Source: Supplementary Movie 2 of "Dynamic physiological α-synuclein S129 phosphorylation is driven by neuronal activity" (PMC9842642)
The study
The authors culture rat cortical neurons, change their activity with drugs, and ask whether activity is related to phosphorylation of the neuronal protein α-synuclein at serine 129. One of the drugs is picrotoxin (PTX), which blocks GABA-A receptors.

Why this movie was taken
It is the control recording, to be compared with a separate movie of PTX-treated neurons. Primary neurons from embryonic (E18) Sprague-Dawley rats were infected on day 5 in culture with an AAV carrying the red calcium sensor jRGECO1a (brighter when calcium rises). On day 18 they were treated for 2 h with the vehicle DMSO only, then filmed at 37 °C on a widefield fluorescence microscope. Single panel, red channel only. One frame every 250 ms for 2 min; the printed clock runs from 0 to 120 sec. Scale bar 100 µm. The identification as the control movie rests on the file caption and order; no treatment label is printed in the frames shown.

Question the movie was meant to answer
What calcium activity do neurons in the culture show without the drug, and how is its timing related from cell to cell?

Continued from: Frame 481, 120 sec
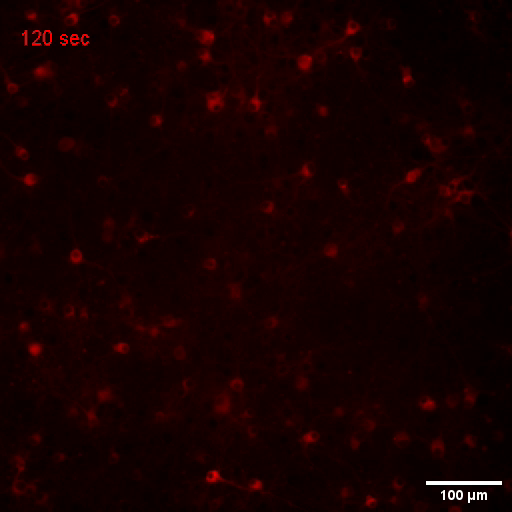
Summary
The cultured cortical neurons form a recurrent network in which glutamatergic excitation spreads spikes and GABA-A inhibition, presumably intact in DMSO, restrains them. Spikes admit calcium, and jRGECO1a reports it as a fast rise and slower fall.

About 23 partial shared rises run through the culture in 2 min, from about 2.5 sec to the last frames. The large ones come near 11.5, 31.5, 55, 72, 78, 86, 99, 106, 112 and 119 sec, the weakest between 41 and 51. Each recruits cells hundreds of micrometres apart within about a quarter of a second. Roughly 30 to 45% of 112 measured somata rise in an event, against about 12% in moments between events. A core (the crowded right-hand cluster, the small neuron right of centre, the ring-shaped left-edge cell, the lower-left corner cells) takes part in nearly all of them; other cells join only the large ones, often later. Independent bursts run alongside, such as those near 5.5, 29, 62, 67 and 95 sec. Calcium halves in about 1 to 2.5 sec. Slow dimming of roughly 10% over the movie probably includes bleaching.

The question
Without PTX, neurons are neither independent nor locked together. A core fires in partial synchrony every 2 to 8 sec while many active cells keep their own time; correlation between typical pairs of somata is low (median about 0.1 after subtracting surrounding signal). The separate PTX movie shows what loosening that restraint looks like: 52 near-identical events 2.3 ± 0.1 sec apart, joined on average by about 90% of measured somata. The contrast supports inhibition limiting recruitment, though it rests on one field per condition. Other cortical cultures agree: more interneurons gave more frequent bursts with fewer participants, and small, low-attendance bursts disappeared under GABA-A antagonists (PMC8326976), while under bicuculline synchronous events tend to involve almost every cell (PMC3795681). Spikes, synapses and α-synuclein phosphorylation are not shown.

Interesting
1. Shared rises became sparser but mostly larger. Their mean spacing went from about 4.4 sec (11 to 55 sec) to 6.4 sec (55 to 119 sec), after a weak spell and a short pause. Larger events may leave more adaptation or synaptic depression to recover from. Confidence is moderate for the spacing, low for the cause. Longer recordings and electrode arrays would test it.

2. Participation had an order. The ring-shaped cell and the cluster rose first, and the left-edge neuron usually peaked about a quarter to three-quarters of a second later, including at 86 sec. Longer firing or a higher threshold could explain the lag. Confidence is moderate for the lag, low for the wiring, given 4 frames per second. Faster imaging, AMPA/NMDA blockers and paired recordings would help.

3. Brightness did not predict silence. Of the 112 somata, 18 showed no fast rise, including only 4 of the 28 brightest; one of those 4 was partly clipped in the display. Silent cells may be strongly inhibited, unhealthy, calcium-loaded or non-neuronal. Confidence is moderate that they stayed steady. Potassium depolarisation, TTX and later GAD67 staining would help, and staining the same cells for phosphorylated S129 could relate activity to phosphorylation cell by cell.

